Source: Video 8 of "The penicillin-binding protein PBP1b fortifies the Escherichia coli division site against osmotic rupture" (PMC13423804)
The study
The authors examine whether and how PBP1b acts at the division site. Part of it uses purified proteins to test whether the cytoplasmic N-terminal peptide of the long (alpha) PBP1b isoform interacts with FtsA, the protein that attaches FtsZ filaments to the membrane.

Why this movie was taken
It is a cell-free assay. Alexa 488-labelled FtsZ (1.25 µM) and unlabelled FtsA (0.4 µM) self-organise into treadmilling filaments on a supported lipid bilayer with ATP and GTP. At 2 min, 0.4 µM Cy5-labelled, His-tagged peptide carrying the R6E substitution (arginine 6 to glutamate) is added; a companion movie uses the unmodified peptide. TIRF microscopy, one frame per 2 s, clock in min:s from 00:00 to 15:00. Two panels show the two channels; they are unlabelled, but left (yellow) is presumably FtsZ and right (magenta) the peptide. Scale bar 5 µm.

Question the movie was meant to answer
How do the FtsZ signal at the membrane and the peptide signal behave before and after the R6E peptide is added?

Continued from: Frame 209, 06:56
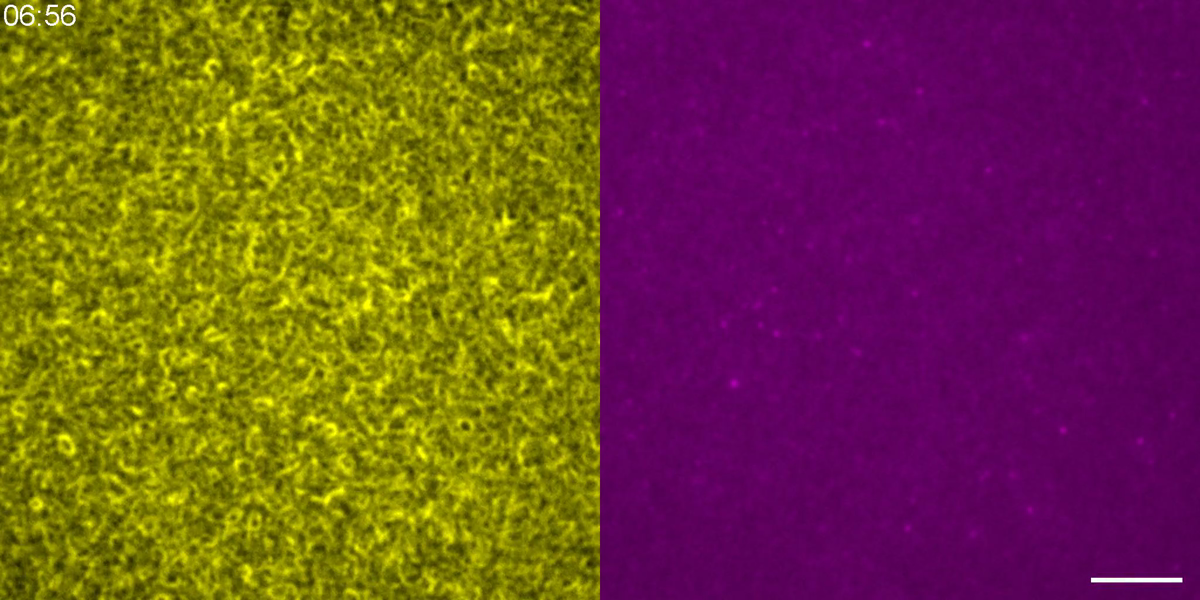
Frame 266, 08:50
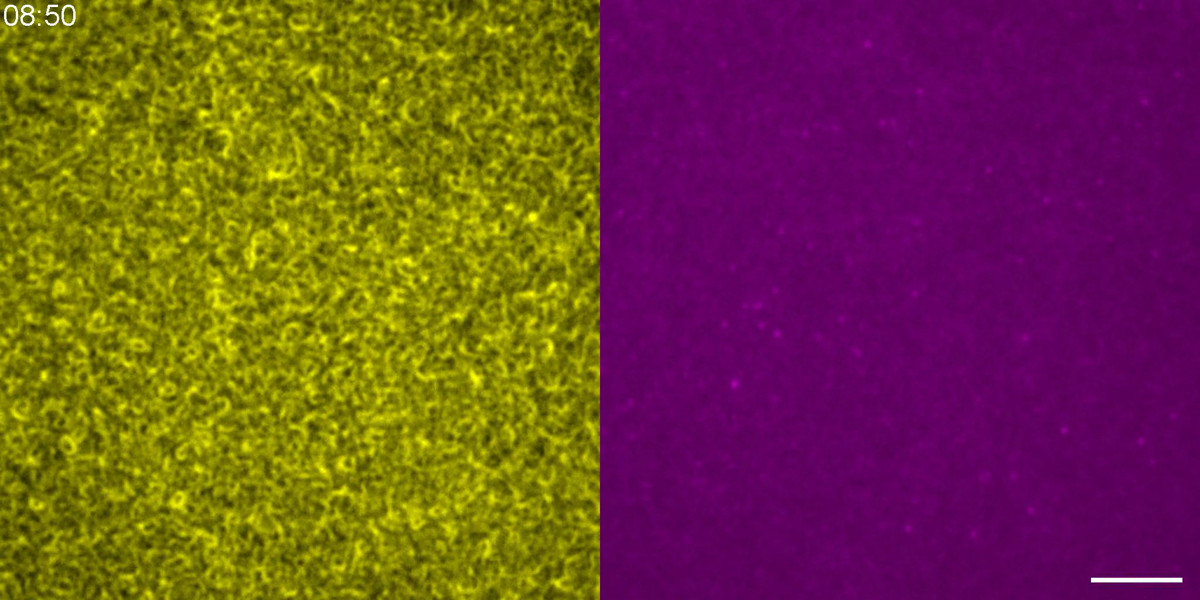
The FtsA-anchored FtsZ network has reached something close to a steady state, in which filaments are replaced while the total amount on the bilayer barely changes. The mesh stays dense and continuous and dims by only about 3%, so the post-addition surplus has largely relaxed and R6E still causes no disassembly nearly five minutes after its signal appeared. Bundles turn over as fast as before addition, the pattern losing about half its similarity in 40 s. One bright ring is an open arc at 07:14, closed at 07:34 and open again at 07:54 at the same site, while other rings last much less or much longer. Brightness circulates around the persistent rings in one dominant sense, at roughly 5 degrees per second (about 40 nm/s at the rim), close to the 34 nm/s reported for membrane-targeted FtsZ rings (PMC5979038). They are thus treadmilling, not stalled.

The R6E peptide stops declining near 07:20 and has begun to rise slightly by 08:50. Dispersal and bleaching are therefore now outweighed, probably by peptide binding lipids or exchanging with solution. The same fixed spots remain and no FtsZ-like pattern is visible, so there is still no sign of strong recruitment through FtsA.

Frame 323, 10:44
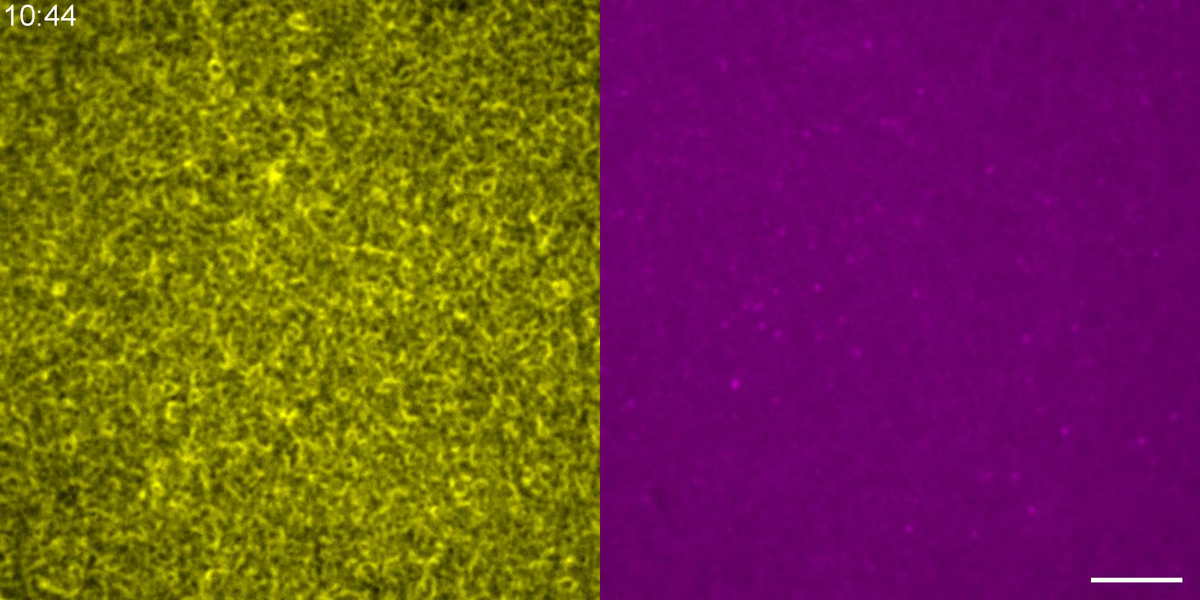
FtsA keeps the FtsZ network assembled and turning over close to steady state, nearly seven minutes after the R6E signal appeared. The mesh dims by about 6% and stays continuous and equally sharp, which slow photobleaching or a small filament loss could explain. Ring turnover is clearer: two long-lived rings last to about 09:48–10:06 but are no longer distinct by 10:44, while another becomes clear around 10:06 and stays in place for at least 40 s. Rings therefore form and dissolve within the mesh, as expected of treadmilling filaments. One bundle site condenses into a bright, stationary patch, probably local bundling or the start of an aggregate.

The R6E peptide's even layer now rises steadily, by about 10% across the interval, as FtsZ dims. Slow His-tag binding to lipids could cause this, or slow equilibration with solution; unchanged sharpness makes focus drift unlikely. The fixed spots persist, but neither the new rings nor the bright patch has a clear peptide counterpart, so strong recruitment through FtsA remains unsupported.

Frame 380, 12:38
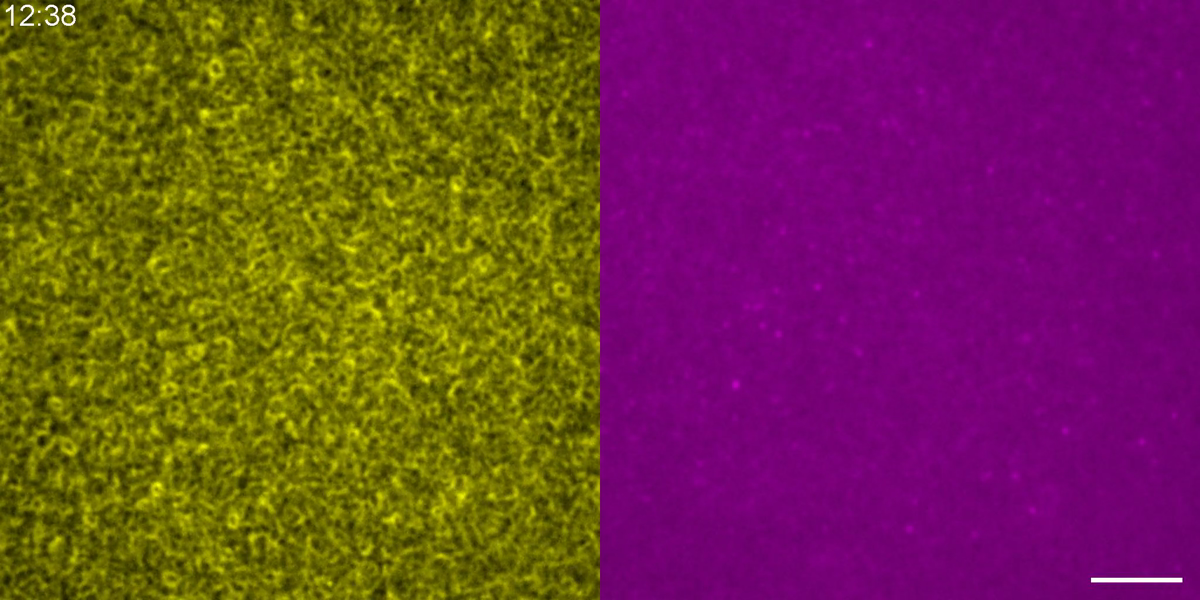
FtsA still anchors a continuous, remodelling FtsZ network, now more than eight minutes after the R6E signal appeared. The bright patch I thought might be a starting aggregate loosens from about 11:04, has a partly ring-like outline by 11:22, fades through 12:00 and is no longer distinct by 12:20. It was therefore more likely a temporary bundle or crowded ring, whose filaments were replaced or dispersed. At least one ring stays in place throughout, while most surrounding bundles change, so long-lived rings coexist with rapid turnover. The mesh dims by about 9% overall, which fits slow photobleaching or modest filament loss.

The R6E peptide's even layer continues its slow rise at a steady pace through the whole interval, gaining about a tenth without levelling. Gradual His-tag binding to lipids could explain this, though slow background drift remains possible. Its rise against falling FtsZ, with fixed spots and no visible peptide mesh or rings, argues further against strong filament-linked recruitment through FtsA.

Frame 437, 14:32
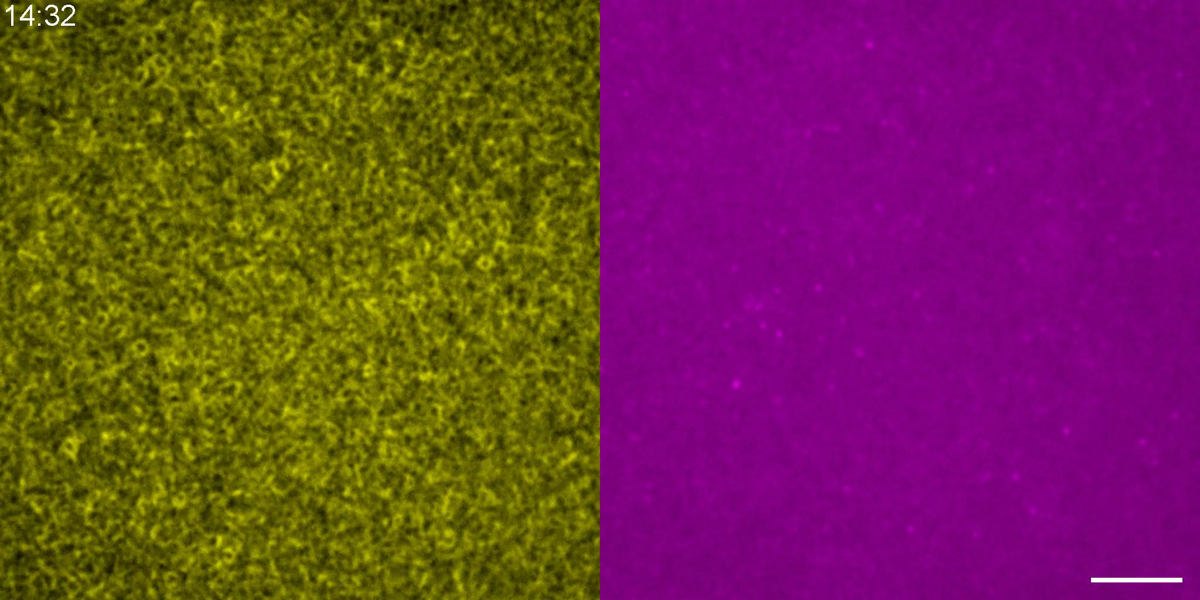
FtsA still holds a continuous, remodelling FtsZ network more than ten minutes after the R6E peptide signal appeared, so the peptide causes no disassembly or wholesale detachment in this movie. A new ring is clear by 13:36, distorts by 14:12 and is an open, irregular cluster by 14:32, while a nearby short bundle brightens and then fades. Another ring stays in place from about 13:16 onward. Filaments probably close on themselves and reopen as subunits exchange, and brightness still circulates mainly clockwise around the persistent rings, so treadmilling continues. FtsZ dims by about 8% more, as bleaching or modest filament loss could explain, yet its signal is still no lower than just before addition.

The R6E peptide's even layer keeps rising, by a little under a tenth. Slow His-tag binding to lipids remains plausible, but drift could contribute. The persisting fixed spots stand out less against this brighter layer, and neither ring has a clear peptide counterpart. Peptide presence without visible filament patterning fits R6E weakening FtsA interaction, but only the unmodified peptide can show that arginine 6 is responsible.

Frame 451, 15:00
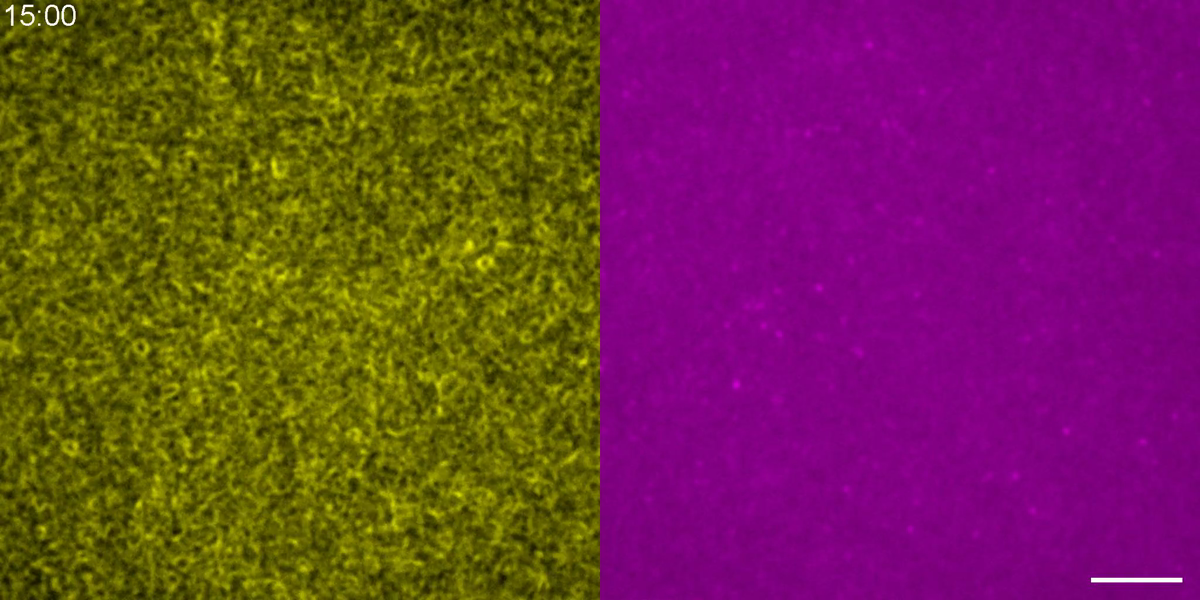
FtsA keeps FtsZ in a continuous, remodelling mesh to the end of the recording, eleven minutes after the R6E peptide signal appeared, with no clear change in overall amount over the last 28 s. Most bundles change, while a few small rings hold their positions. The open cluster left at 14:32 briefly curls around a dark centre near 14:44 and is a hooked bundle by 15:00. One ring site, occupied since before 06:00, is distorted at 14:32 and compact again from about 14:42. Filaments thus both close and reopen as subunits exchange along curved, treadmilling paths.

The R6E peptide stays an even layer with the same fixed spots and no clear counterpart to the persistent rings. Across the movie, FtsZ shows a temporary rise after addition, then slow dimming to about its pre-addition level, while the peptide never visibly adopts the filament pattern and covaries with it only faintly. In the companion movie the unmodified peptide clearly copies the mesh and FtsZ vanishes from view within seconds. The contrast supports arginine 6 being needed for the peptide's action on the FtsA–FtsZ network, though weak residual binding is not excluded and FtsA itself is unlabelled.

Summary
FtsA binds the bilayer and anchors FtsZ filaments, which treadmill by GTP-driven subunit exchange. At 00:00 FtsZ already forms a dense mesh of short curved bundles. It dims mostly over about 40 s, reaches a low near 01:50, then rises by about 20% to 03:50 while bundles are replaced. Both channels are effectively blank from 03:52 to 03:58. At 04:00 the same bundles reappear, shifted by about 1 µm, so this was an imaging gap, probably for peptide addition, not disassembly.

The R6E peptide signal appears strongly at 04:00, later than the nominal 2 min, peaks near 04:08, falls until about 07:20, then rises steadily to 15:00. It stays an even layer with fixed spots, probably peptide tethered to lipids by its His tag plus some in solution. FtsZ returns nearly 50% brighter at 04:00, rises further until about 04:22–04:32, relaxes mostly by 05:40, then dims slowly, ending no lower than just before addition. The mesh remains continuous, remodelling around small rings to the end.

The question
Before addition, FtsZ forms a remodelling mesh and the peptide channel is black (00:00–03:50), though it may not have been recorded. Afterwards, peptide is present across the membrane without visibly copying the filaments (04:32, 08:50, 15:00), and FtsZ rises temporarily, then settles without detaching. Its pattern turns over about as fast as before, losing roughly half its similarity in 40 s.

In the companion movie with the unmodified peptide, FtsZ also brightens briefly when imaging resumes (02:10–02:12), but then falls below the display range within about 15 s, while the peptide clearly copies the vanishing mesh (correlation about 0.6). With R6E that correlation never exceeds about 0.13. Together, the movies support arginine 6 being needed both for recruitment to the FtsA–FtsZ network and for removing FtsZ from the membrane. One movie of each, unlabelled FtsA and unknown display scaling limit this. Weak R6E binding is not excluded, and an even layer alone is not decisive: overlap of an FtsN peptide with FtsZ also dropped at 0.4 µM wild-type FtsA in other work (PMC9098913).

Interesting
1. FtsZ at the membrane surges for about a minute after the peptide appears (04:32). As the unmodified peptide also gives a brief surge, mixing or a change in imaging is likelier than an effect specific to R6E. I am moderately confident that the surge is real, but not of its cause. Buffer-only additions with constant laser settings would test this.

2. Small rings stay in place for a minute or more, one site from before 06:00 to 15:00, while surrounding bundles are replaced. Brightness circulates around them mainly clockwise as displayed, before and after addition, at about 5 degrees per second, or roughly 40 nm/s at a radius near 0.43 µm. Membrane-targeted FtsZ rings turned clockwise at 34 nm/s elsewhere (PMC5979038). I am confident of the shared sense of rotation, less so of the speed. Faster imaging and a GTPase-deficient FtsZ would test this.

3. The peptide covaries faintly with the FtsZ mesh: very slightly dimmer over bundles at 04:00, slightly brighter from about 05:00, by only 0.2–0.3%. The later part follows the changing filaments, so it is not a fixed background, but it could be weak FtsA binding or Alexa 488 spill-over. Single-label controls and bilayers without FtsA would separate these. The layer's slow rise after 07:20 also occurs with the unmodified peptide, so gradual lipid binding is likelier than a response to the FtsZ mesh.

